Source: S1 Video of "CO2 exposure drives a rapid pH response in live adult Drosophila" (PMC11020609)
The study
The authors image a genetically encoded pH sensor in living, intact adult Drosophila females, through the ventral abdominal cuticle, while the flies are given a one-minute pulse of 100% CO2. They compare control flies with flies lacking Imaginal disc growth factors (Idgfs).

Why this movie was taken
It is a control fly (y w;; tpHusion). The sensor, tpHusion, is expressed ubiquitously from a tubulin promoter and tethered to the plasma membrane. It joins superecliptic pHluorin (green, brighter at higher pH) to FusionRed (magenta, relatively insensitive to pH); the two channels are merged. The yellow outline marks the region of main-body follicle cells of a mid-stage egg chamber where intensity was measured. The fly was chilled on ice, glued to a glass-bottom dish and slightly flattened. Confocal, one frame every 15 s for 10 min (clock printed, min:sec). CO2 was turned on at 1 min and off at 2 min. Scale bar 50 µm.

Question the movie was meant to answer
Does intracellular pH in the follicle cells change over the recording, and if so, when and how?

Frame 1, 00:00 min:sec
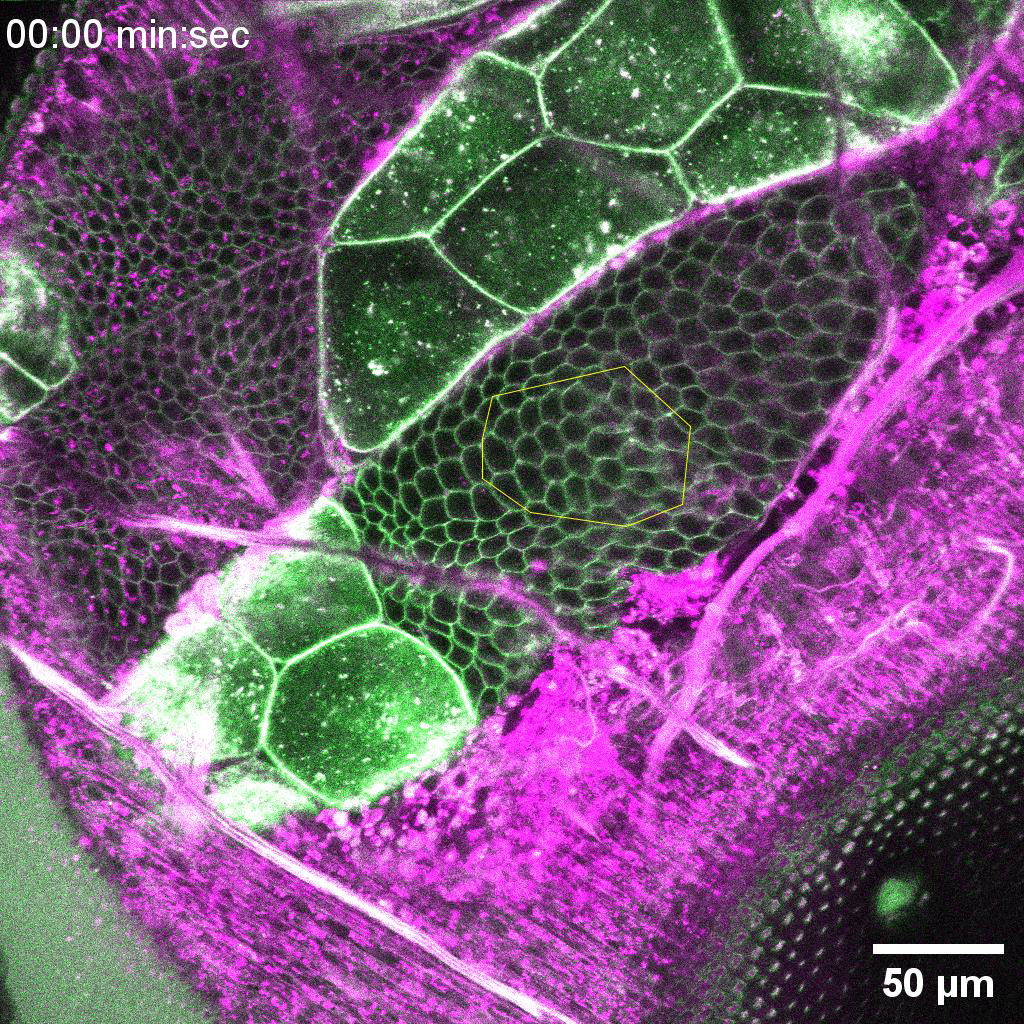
The ovary lies beneath the abdominal cuticle, and its egg chambers keep their normal gas supply because the fly is intact. In the central chamber, large germline nurse cells, which supply the oocyte through cytoplasmic bridges, sit beside a close-packed sheet of somatic main-body follicle cells, which at this stage normally covers the oocyte and builds its eggshell. Neighbouring chambers, branching tubes that are probably tracheae, and muscle or other abdominal tissue surround them.

Animal cells usually hold cytosolic pH slightly above 7 using buffers and membrane acid-base transporters. Inhaled CO2 should travel through the tracheae, cross membranes and hydrate to bicarbonate and protons, faster where carbonic anhydrase is present. Acidification would dim pHluorin relative to FusionRed; recovery would reflect CO2 washout plus buffering and transport. The comparison with Idgf-deficient flies asks whether these secreted chitinase-like proteins affect that response.

Now, a minute before CO2, the follicle cells are at rest: pHluorin clearly traces their membranes in an unbroken mosaic, inside the outline and beyond it. Nurse-cell membranes are brighter still, while muscle and surrounding tissue are dominated by FusionRed. Those differences may reflect expression, depth or sensor turnover as well as pH, so each tissue is best compared with itself over time.

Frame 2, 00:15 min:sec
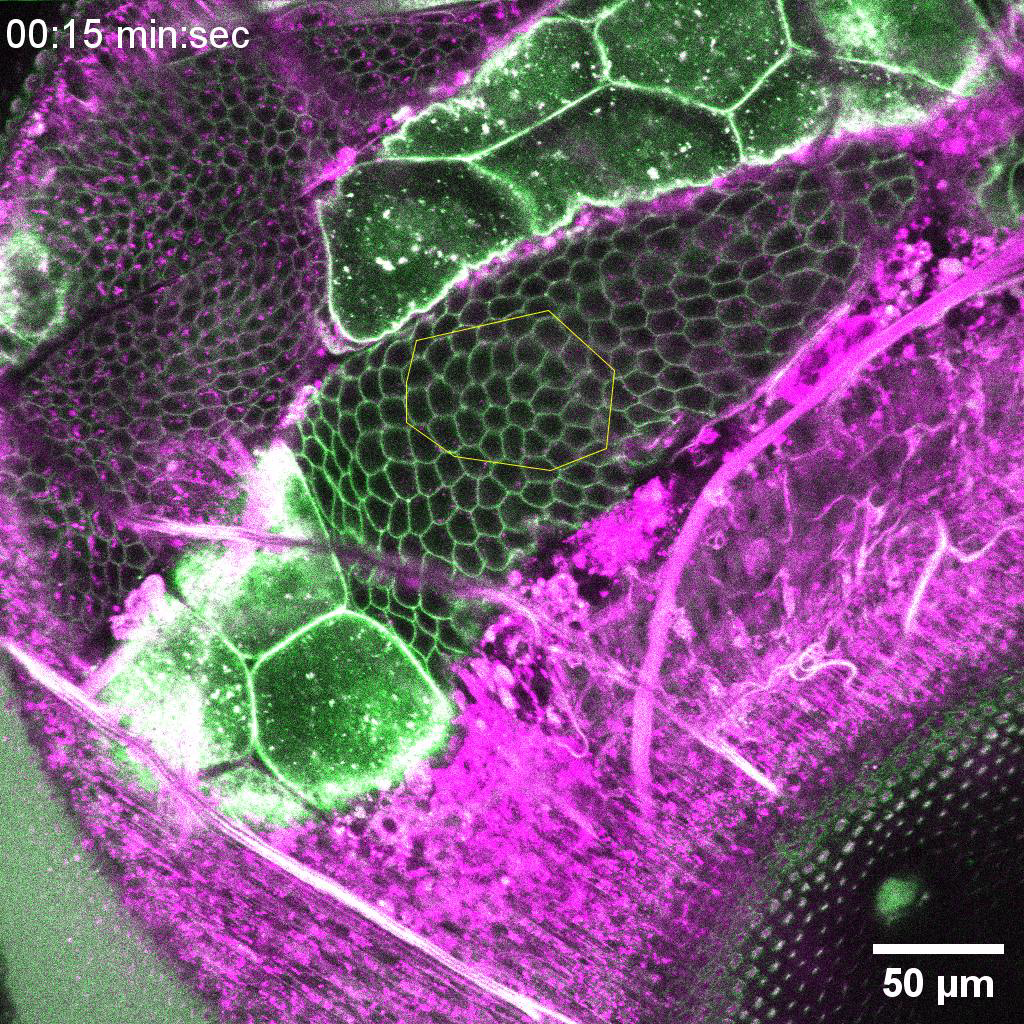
The ovary is moving inside the living abdomen, while the follicle cells show no clear pH change. The outlined patch of follicle epithelium has shifted about 35 µm, and the outline follows it, but the abdominal cuticle and the long body-wall fibres have stayed put, so this is organ movement and not stage drift. Ovarian sheath muscle contracts spontaneously in flies, and is a likely source here, though gut or abdominal-wall movements could also push the chambers. The neighbouring nurse-cell cluster shortens, and its once smooth edge buckles into scallops, as expected if it is being squeezed.

That cluster slides relative to the follicle sheet, so it probably belongs to an adjacent chamber; the sheet's own nurse cells are more likely those at its other end.

The follicle cells keep their junctions and neighbours. Their membrane pHluorin remains similar relative to FusionRed; small differences, including loss of a hazy patch, fit a changed optical section. CO2 is still off.

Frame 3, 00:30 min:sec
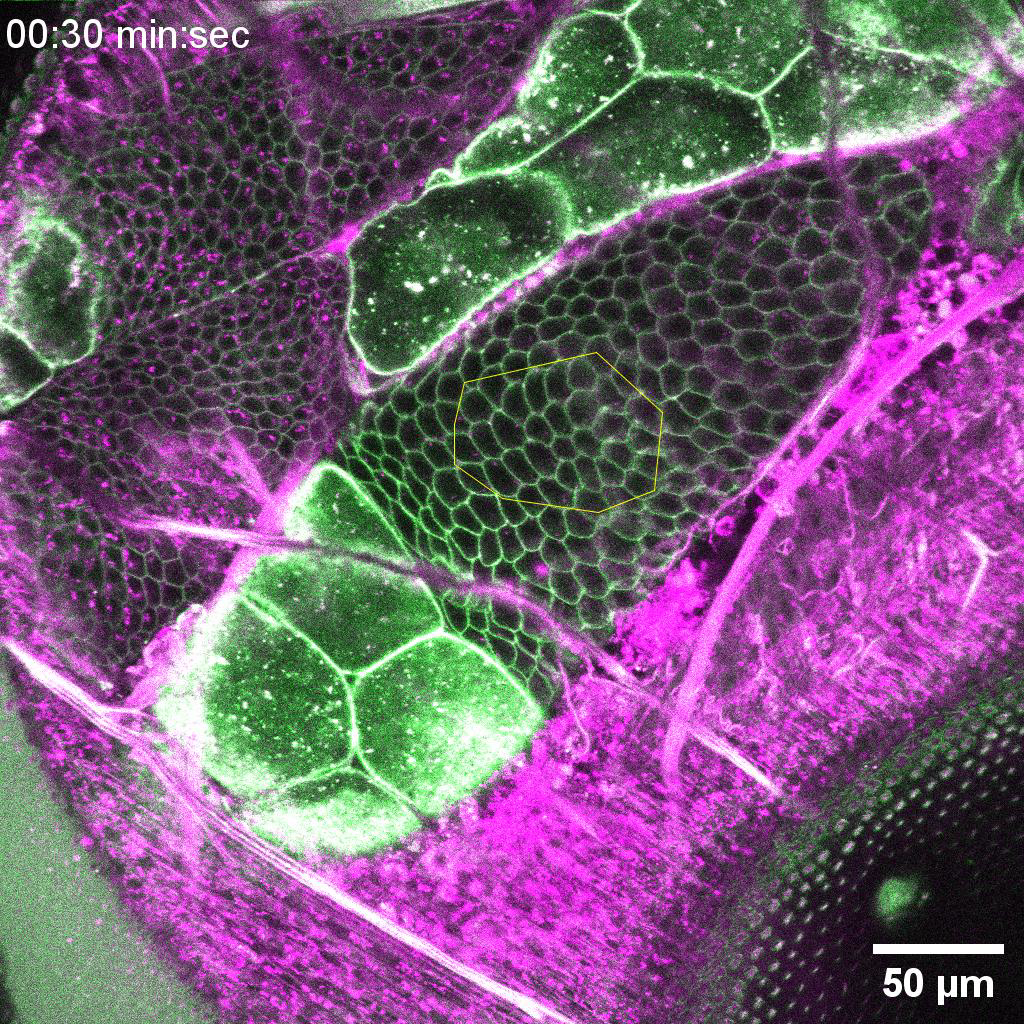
The ovary is still being pushed within the abdomen, and the movement now deforms the follicle epithelium as well as carrying it. The outlined cells travel roughly another 25 µm, but the adjoining nurse cells at the sheet's end move farther, closing on them. Follicle cells nearest that boundary become narrower and more elongated, while the sheet stays continuous. This looks like elastic compression, with junctions holding neighbours together, since 15 s is very short for cell rearrangement. Meanwhile the upper nurse-cell cluster loses much of the scalloping on its side facing the sheet, so that buckling was reversible and probably mechanical. Ovarian muscle contraction remains a likely but unseen cause.

Membrane pHluorin inside the outline shows no clear shift against FusionRed. Stronger outlines near the nurse-cell boundary probably reflect crowded, tilted membranes or a changed focal section rather than alkalinization. CO2 is still off, so this remains resting pH during movement.

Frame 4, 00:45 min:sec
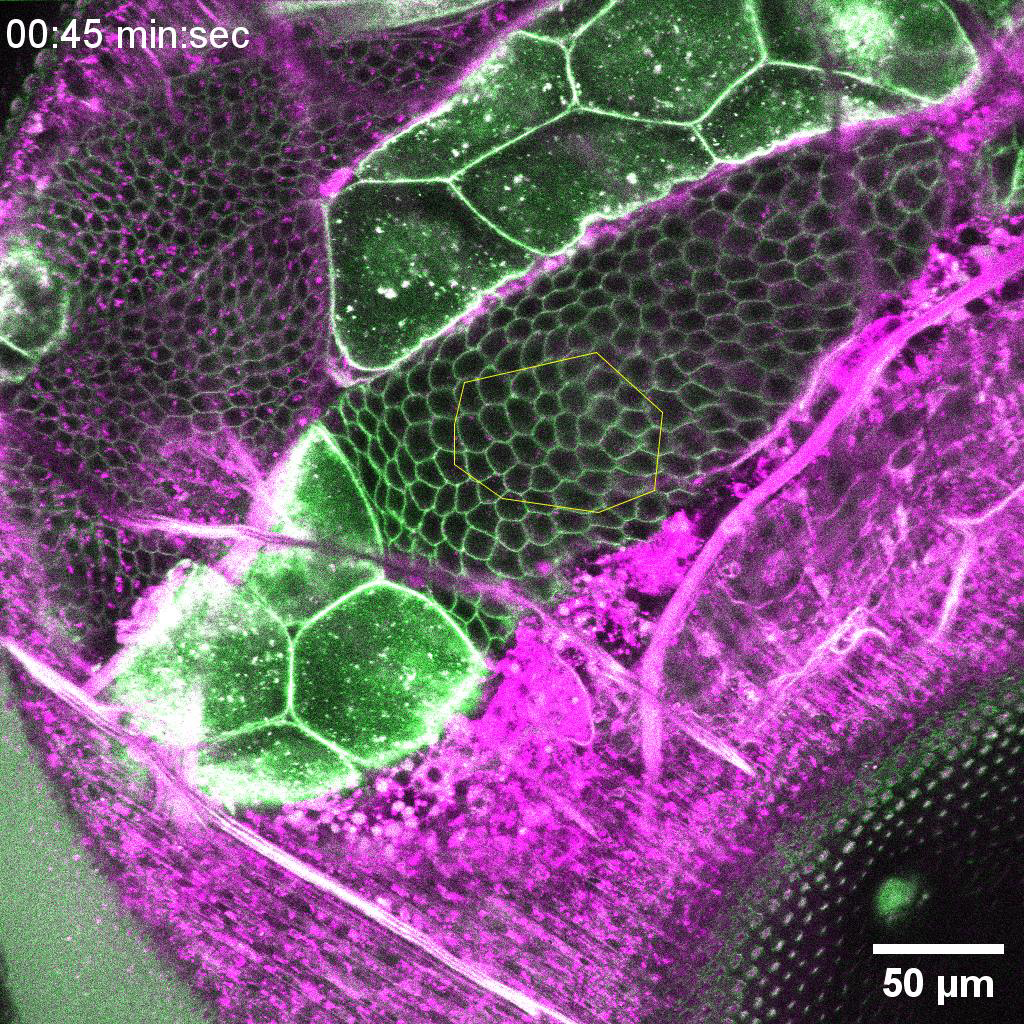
The egg chamber is springing back: the nurse cells that had pressed on the follicle epithelium retreat by roughly 25 µm, while the sheet's far end shifts only about 9 µm. Follicle cells near the nurse-cell boundary become broader and less elongated, and the sheet remains continuous. This supports the earlier reading of reversible elastic compression, probably as a muscle contraction relaxes, although the muscle itself is not seen working. The upper nurse-cell cluster also slides past the sheet, so different chambers are moving independently.

Tissue with many round inclusions now lies along the lower nurse cells and the sheet's edge. It is probably fat body with its storage droplets, brought into view as the organs shift.

Inside the outline, membrane pHluorin shows no convincing change relative to FusionRed. The strong borders near the nurse-cell boundary soften as the cells spread, which fits crowding and membrane tilt better than a pH change. CO2 is still off, so this is the varying resting signal against which the pulse must be judged.

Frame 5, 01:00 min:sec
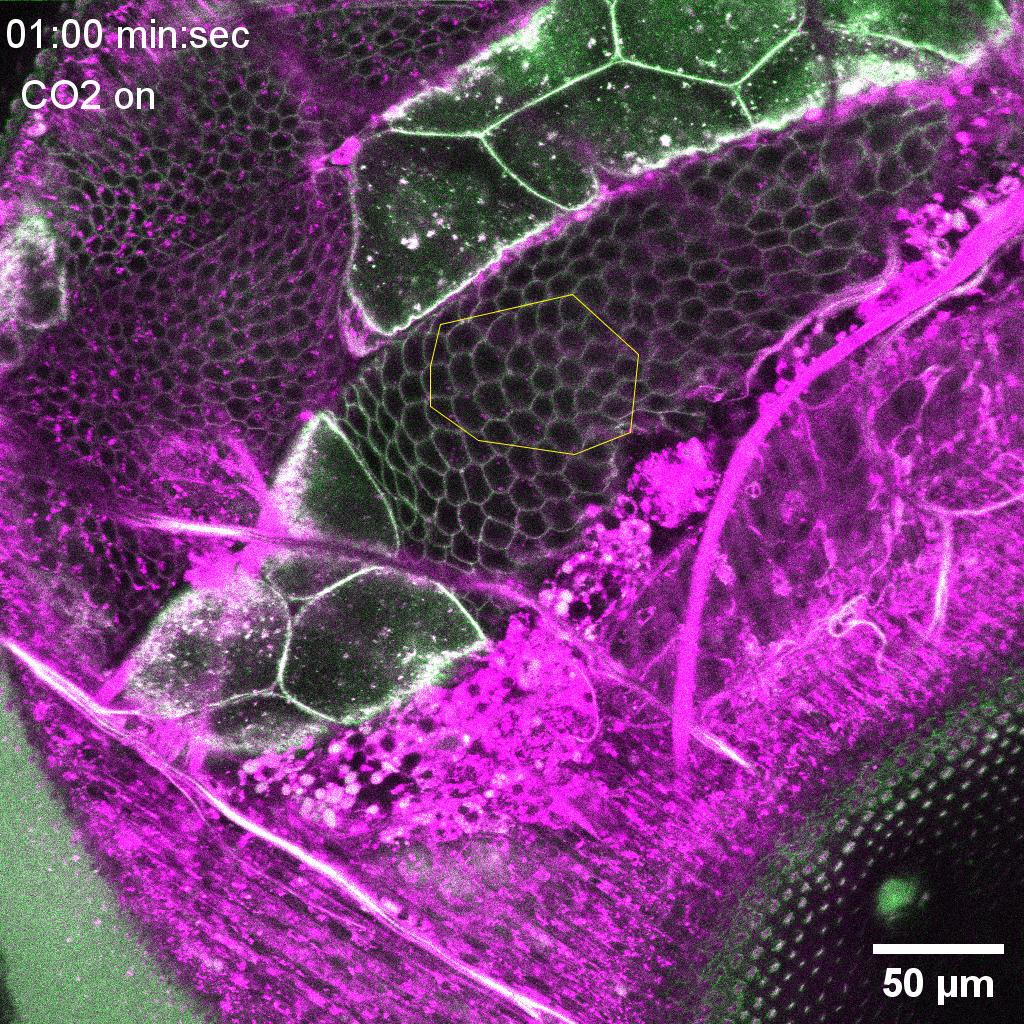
The follicle cells now appear to be acidifying, along with much of the body. CO2 has just come on, and inside the outline pHluorin falls by almost a third relative to FusionRed, so cell borders lose their pHluorin-dominated signal while the epithelium stays intact. The nurse cells dim too, and the muscle or other tissue beyond the sheet shifts toward FusionRed. Autofluorescence from bare cuticle hardly changes, which argues against a general loss of detection.

CO2 probably arrives through the tracheae, crosses membranes and hydrates, releasing protons faster than buffers and transporters can absorb them. The lower nurse cells lose about half their ratio and the upper ones only about a fifth, but that need not mean they differ in chemistry. The loss grows steadily along one direction of the image, even within a single tissue, and other flies of the study show the same trend at this time point. The gas probably took effect while this frame was being scanned, so tissue scanned later had more time to acidify.

The follicle sheet shifts only about 10 µm and the upper nurse cells somewhat farther. Focus may contribute, but a common ratio shift in tissues moving differently favours acidification; earlier movements caused no such change.

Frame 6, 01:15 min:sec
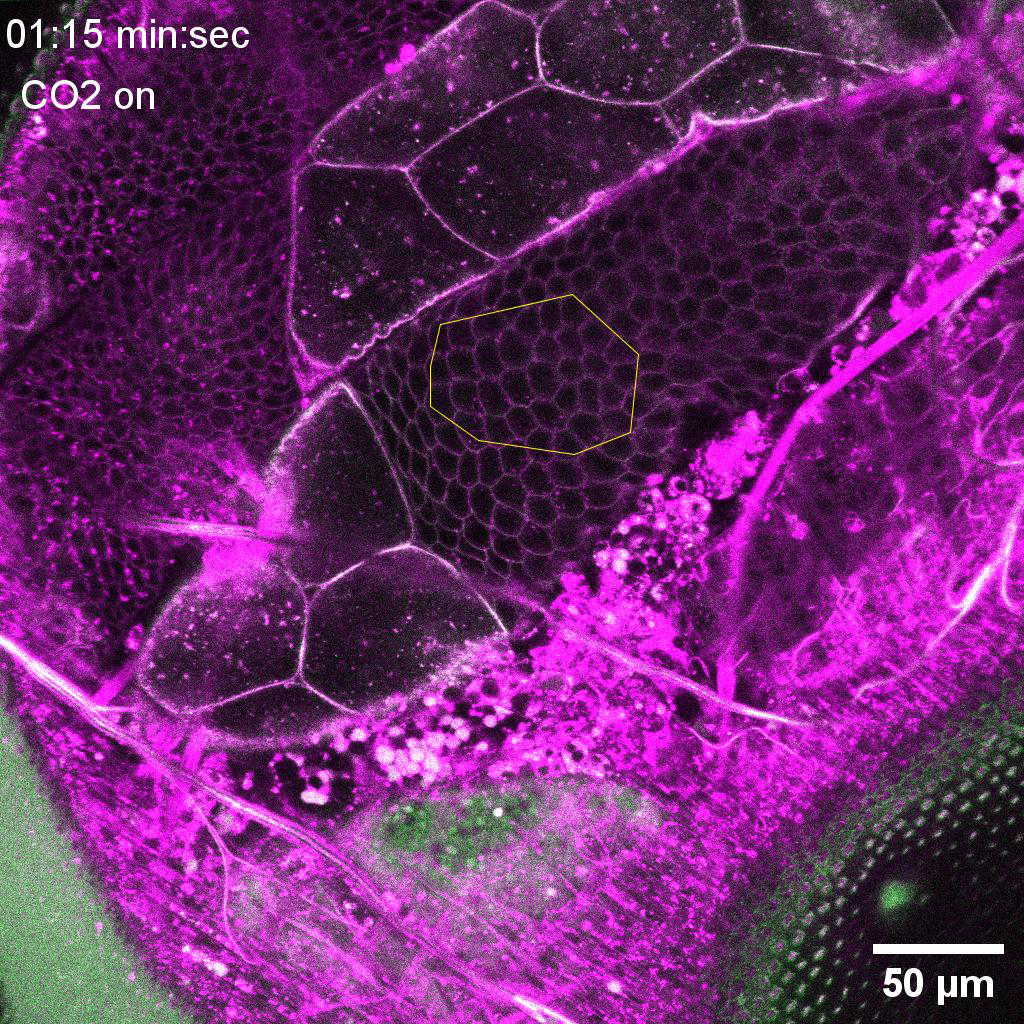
The follicle cells are acidifying further with CO2 still on, and every tissue in view has now joined them. Inside the outline the pHluorin/FusionRed ratio halves again, to about a third of its resting value, so the cell borders are now carried mainly by FusionRed. The upper nurse cells, which had kept strong pHluorin, lose it from both membranes and interior and have nearly caught up with the lower cluster. That near-levelling within one interval fits their earlier lead being mostly a matter of when each was scanned, rather than slower gas delivery or stronger buffering. Cuticle autofluorescence is nearly unchanged, and the epithelium stays continuous, which argues against detection loss or cell damage. Proton production from hydrated CO2 probably still outpaces buffering and acid export.

The upper cluster also slides about 30 µm past the follicle sheet, which itself shifts about 11 µm, and the cluster's edge crinkles again, so organ movement continues under CO2. An oval structure with granular signal in the pHluorin channel enters view, possibly gut with autofluorescent contents; it should not be read as tissue resisting acidification.

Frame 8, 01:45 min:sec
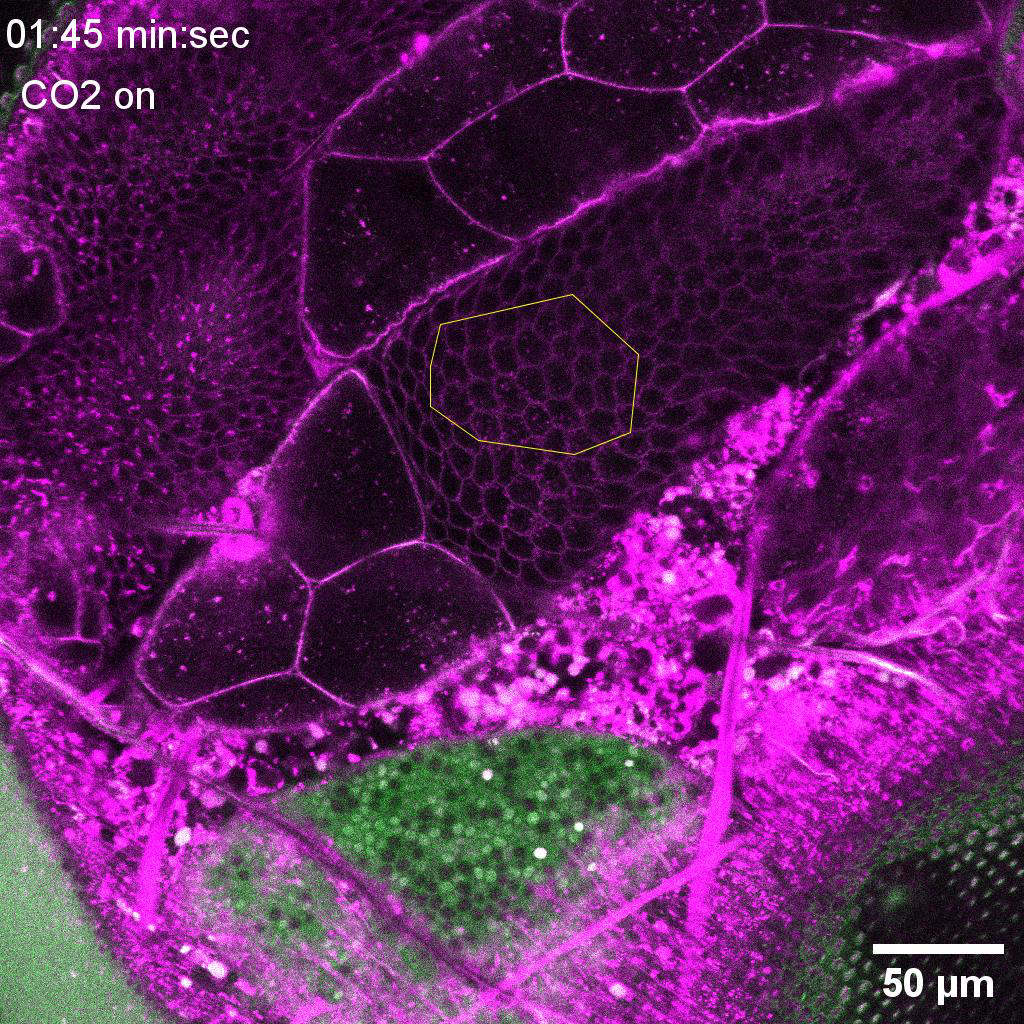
The follicle cells stay acidified as CO2 continues, with almost no pHluorin left against FusionRed in the outlined membranes. Their further loss is small beside the initial drop, so pH may be levelling off, or pHluorin may be nearing the dim end of its range, where further acidification barely registers. The nurse cells keep acidifying: their borders lose pHluorin progressively and become FusionRed-dominated, closing the gap with the follicle sheet. No recovery is visible, so acid export and buffering have not reversed the CO2 load.

The egg chambers now move less: the upper nurse cells shift only about 10 µm over 30 s, and their crinkled edge smooths. CO2 immobilizes flies in other work, so it may be quieting muscle here, but deeper tissue still shifts. The oval body is more fully exposed, and its tightly packed round granules suggest yolk in a late oocyte at least as well as the gut contents proposed earlier; its persistent signal is probably autofluorescence.

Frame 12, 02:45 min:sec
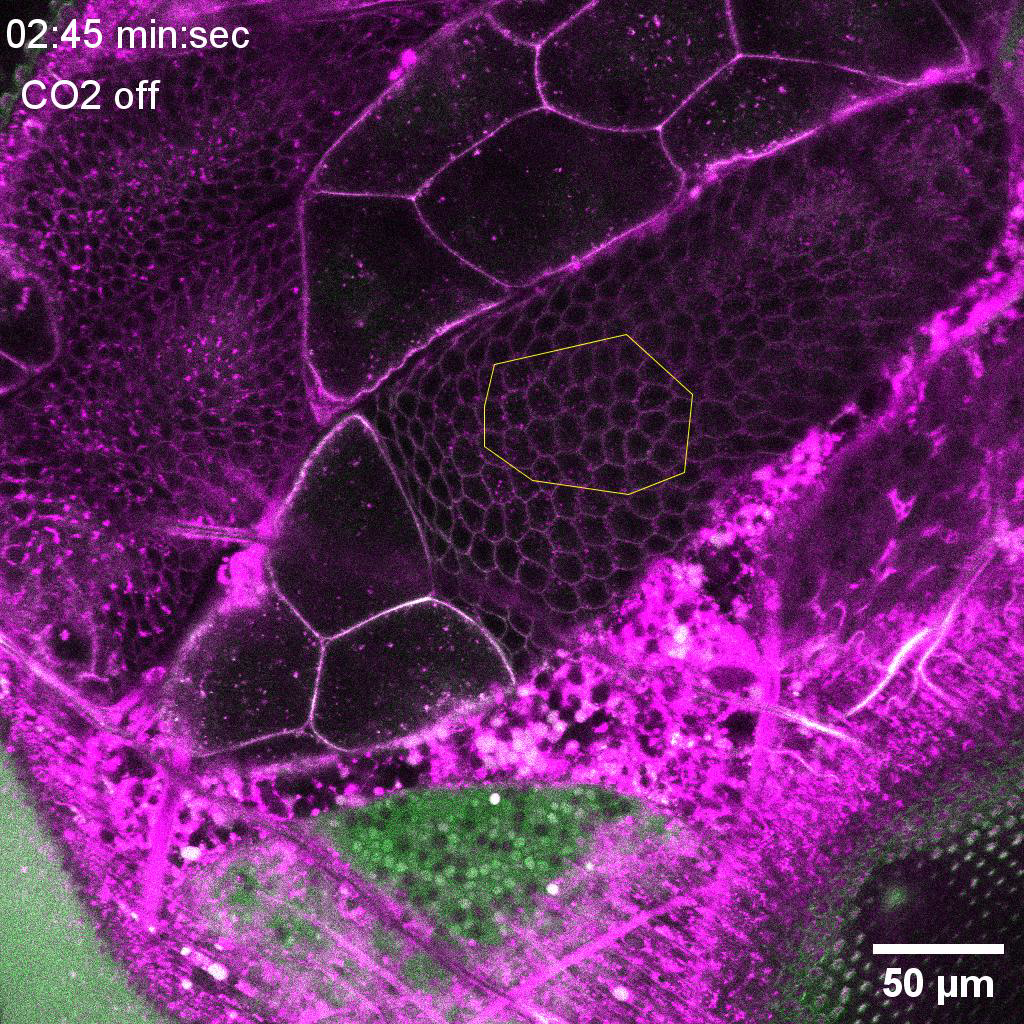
The follicle cells are recovering from acidification. CO2 goes off at 2:00, when their pHluorin is at its lowest relative to FusionRed, about a fifth of rest. A slight gain is already present by 2:15 in follicle and nurse cells alike, too small to be obvious by eye, and it builds at each step. By 2:45 the outlined membranes have regained pHluorin to a little over a third of the resting ratio. This reversal rules out bleaching or sensor destruction as the main cause of the earlier loss.

As CO2 leaves, bicarbonate recombines with protons to form more CO2, raising pH; acid-base transporters may contribute. Recovery starts promptly but is far slower than the fall, so clearing gas from tissue and hemolymph may set the pace. The lower nurse cells and the follicle cells beside them look furthest ahead, but they also had the highest ratio at rest; measured against their own resting levels they are not ahead of the other tissues. Fat body and body-wall tissue remain FusionRed-dominated.

The chambers barely move until 2:15, then follicle sheet and nurse cells drift together by about 7 µm at 2:30 and 11 µm by 2:45, so organ movement is probably resuming as CO2 clears.

